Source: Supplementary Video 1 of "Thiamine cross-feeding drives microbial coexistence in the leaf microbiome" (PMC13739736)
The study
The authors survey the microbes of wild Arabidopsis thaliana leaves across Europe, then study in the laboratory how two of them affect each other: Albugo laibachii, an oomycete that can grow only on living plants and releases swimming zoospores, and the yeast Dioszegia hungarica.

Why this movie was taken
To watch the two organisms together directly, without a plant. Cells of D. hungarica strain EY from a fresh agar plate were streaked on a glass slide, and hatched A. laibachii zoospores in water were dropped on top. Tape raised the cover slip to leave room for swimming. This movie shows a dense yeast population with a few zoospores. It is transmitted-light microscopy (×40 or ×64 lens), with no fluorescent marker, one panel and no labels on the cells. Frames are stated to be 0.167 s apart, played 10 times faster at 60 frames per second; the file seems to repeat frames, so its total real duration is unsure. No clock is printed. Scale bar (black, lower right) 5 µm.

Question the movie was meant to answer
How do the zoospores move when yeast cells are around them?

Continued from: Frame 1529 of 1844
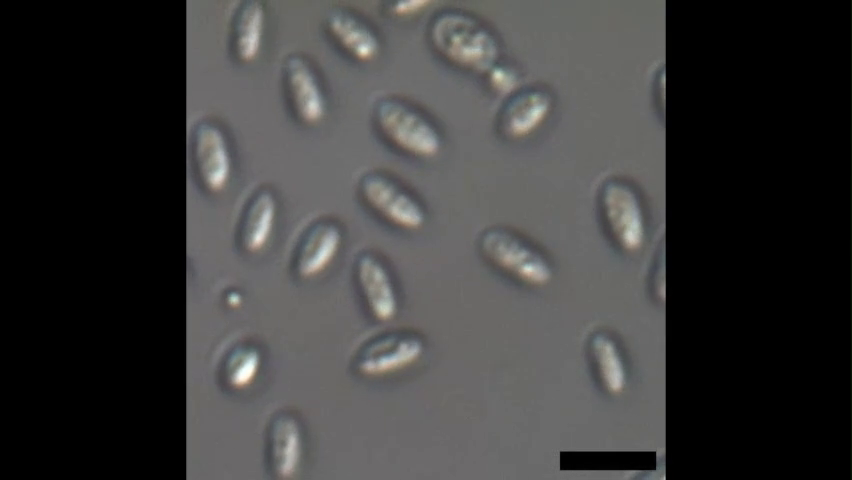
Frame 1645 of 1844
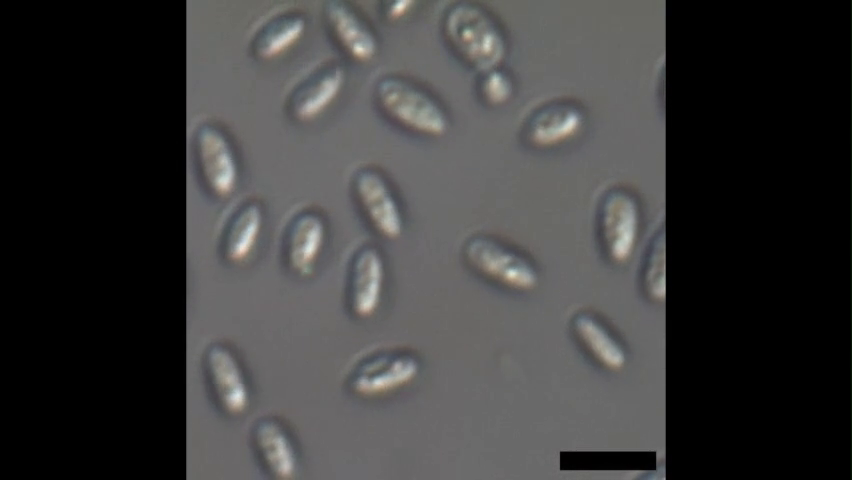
The presumed zoospore diffuses back to the third yeast, which it had just left, and makes a long contact without holding one site. It crosses about 3 µm of open water in the first third of the interval, reaches the cell's lower tip, and remains there, shifting from beneath the tip to the flank and back, and changing from bright to dark as it slips above or below the cell. This long stay keeps weak, sliding attraction possible, but slowed diffusion beside a wall also fits, and its steps do become smaller in contact. No germ tube, flattening or change of shape suggests settling.

The yeasts keep trading neighbours. The central cell pulls about 2 µm from the vacuolated yeast below and ends nearly tip to tip with the cell above, while the yeast beside the bud withdraws, confirming that it was not bound. Two upper cells each turn about 60°, and the side cell that was nearly end-on lies flat again.

The bud looks rounder, probably from its new angle and focus, since growth should be far slower. A faint, slender trace reappears in open water, still unidentified.

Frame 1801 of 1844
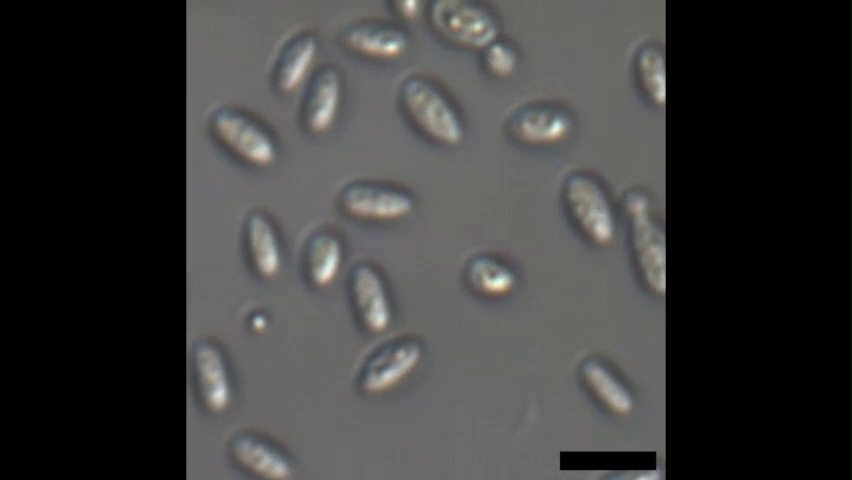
The presumed zoospore leaves its yeast again, so even that long stay was not lasting attachment. It slips from beneath the tip to the flank, then moves into open water by the first third of the interval and hovers about 3–4 µm away. It changes from dark to bright as its focal depth shifts, with no sign of steady swimming after its release, so the contact neither trapped it nor set it running.

The yeasts keep turning independently by thermal motion. One central cell swings through roughly 55° to lie nearly flat, mostly after the first third. A cell at the opposite edge tilts one way, then turns sharply back. The isolated yeast shortens, lengthens, then becomes compact as it tips toward end-on, so it is not an arriving zoospore.

The knobbed yeast at the edge moves further into view with a narrow neck, probably another mother and bud. *D. hungarica* was described with sterigmata or neck-like connections (PMC10858432), so a stalked bud is also possible. The upper mother and bud turn late, still joined. The faint slender body changes angle, consistent with tumbling.

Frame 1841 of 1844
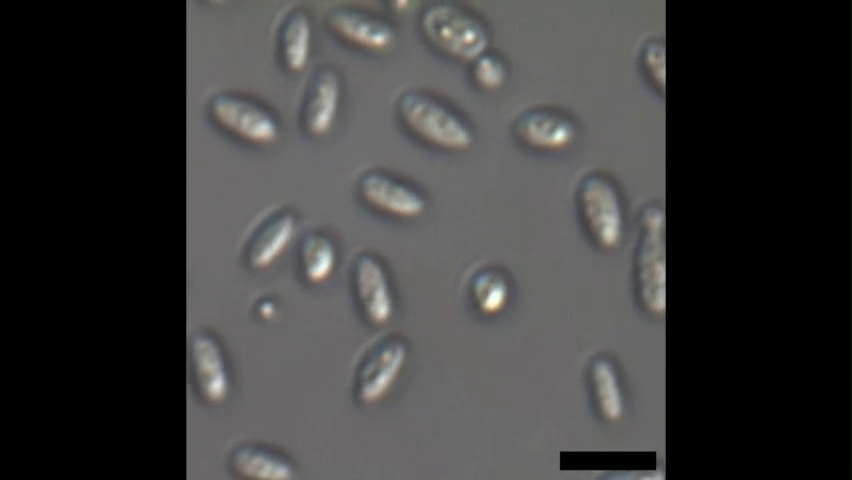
The presumed zoospore ends the movie in open water, shifting by no more than about 1 µm and not rejoining a yeast. Over the whole sequence its steps kept no heading, as in thermal motion, so it is either a zoospore that has stopped swimming or a body that was never one.

The yeasts keep jostling to the end. One side cell swings steadily through about 50° and nearly meets its neighbour, which grows more compact as it tips out of the plane. A central cell turns by about 20°, mostly in one mid-interval step, and the isolated yeast becomes almost round early, standing nearly on end. The slender body fades, briefly reappears and is lost, still unidentified.

The upper mother and bud shift together, still joined. The knob on the edge yeast looks broader and its neck less distinct only at the end, too fast for growth, so a changed viewing angle is likely.

The movie therefore shows passive yeasts that do not lastingly bind one another, and a small body that meets three of them repeatedly and leaves each. It cannot show whether yeast stopped that body from swimming, because there is no zoospore-only comparison here.

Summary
*Dioszegia hungarica* yeasts lay loosely dispersed in water as free, walled, non-motile ellipsoids that thermal motion slowly moved and turned. At a nominal 0.167 s per frame the movie spans about 5 min, but less if frames are repeated. Neighbours rotated in different directions, and the yeasts together drifted by only about 1 µm. Cells tipped on end and lay flat again: one compact cell lengthened by frame 209, another stood up by 1117 and was flat by 1253, and a third was nearly end-on at 1841. Close pairs kept separating. One probable mother-bud pair stayed joined throughout.

A refractile body about 1 µm across matches what the authors' companion movies call a hatched *Albugo laibachii* zoospore. It touched an edge yeast near frames 17–45, visited one yeast around 521–965, a second around 989–1137, the first again around 1165–1229 and a third twice, around 1261–1473 and 1569–1700. Each time it left, and it ended in open water. A smaller speck and a slender body also wandered nearby, unidentified.

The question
If this body is a zoospore, it moved near yeast by a halting random walk, not by recognisable swimming. It shifted about 0.5 µm per four frames, successive steps had unrelated directions, and its spread grew in proportion to time, equivalent to roughly 0.1 µm² per second at the nominal rate. Sustained swimming at 0.5 µm per second or more should have shown up. *Phytophthora* zoospores are about 10 µm (PMC9068220) and swim at around 100 µm per second (PMC11554144), so either this one had lost its motility or the identification or scale is in doubt.

The yeasts neither drew it in nor kept it. It spent 43% of the time within 1 µm of a yeast, against about 41% expected for a random walker of the same step size among the same cells, and it showed no average step toward the nearest yeast. One body in one field cannot exclude weak attraction. The bodies in the companion movies with one and three yeasts step just as randomly, so a dense yeast layer is not needed for this motion. Whether yeast had stopped them earlier needs zoospores filmed alone and before mixing.

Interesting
1. The presumed zoospore meets yeasts repeatedly and leaves each one (521–965, 1261–1473, 1569–1700). Near frame 1300 it follows a turning tip, then lets go. This could be brief, weak attraction to the wall, or slower diffusion beside a surface. I favour diffusion, with moderate confidence. Dwell times of inert 1 µm beads would separate these.

2. Is it a motile zoospore? It is small and does not swim. It could have shed its flagella, been damaged, or be a droplet or bacterium. I am fairly sure it is the body the authors mean, but unsure of its nature. A flagellum or DNA stain, and faster filming at higher magnification, would tell.

3. Yeasts meet but do not clump (593, 945, 1841). A hydrated polysaccharide capsule, known in some related yeasts, or surface charge might keep them apart. I am confident there is no lasting adhesion, but the cause is a guess. India ink would reveal a capsule; added salt would test charge.

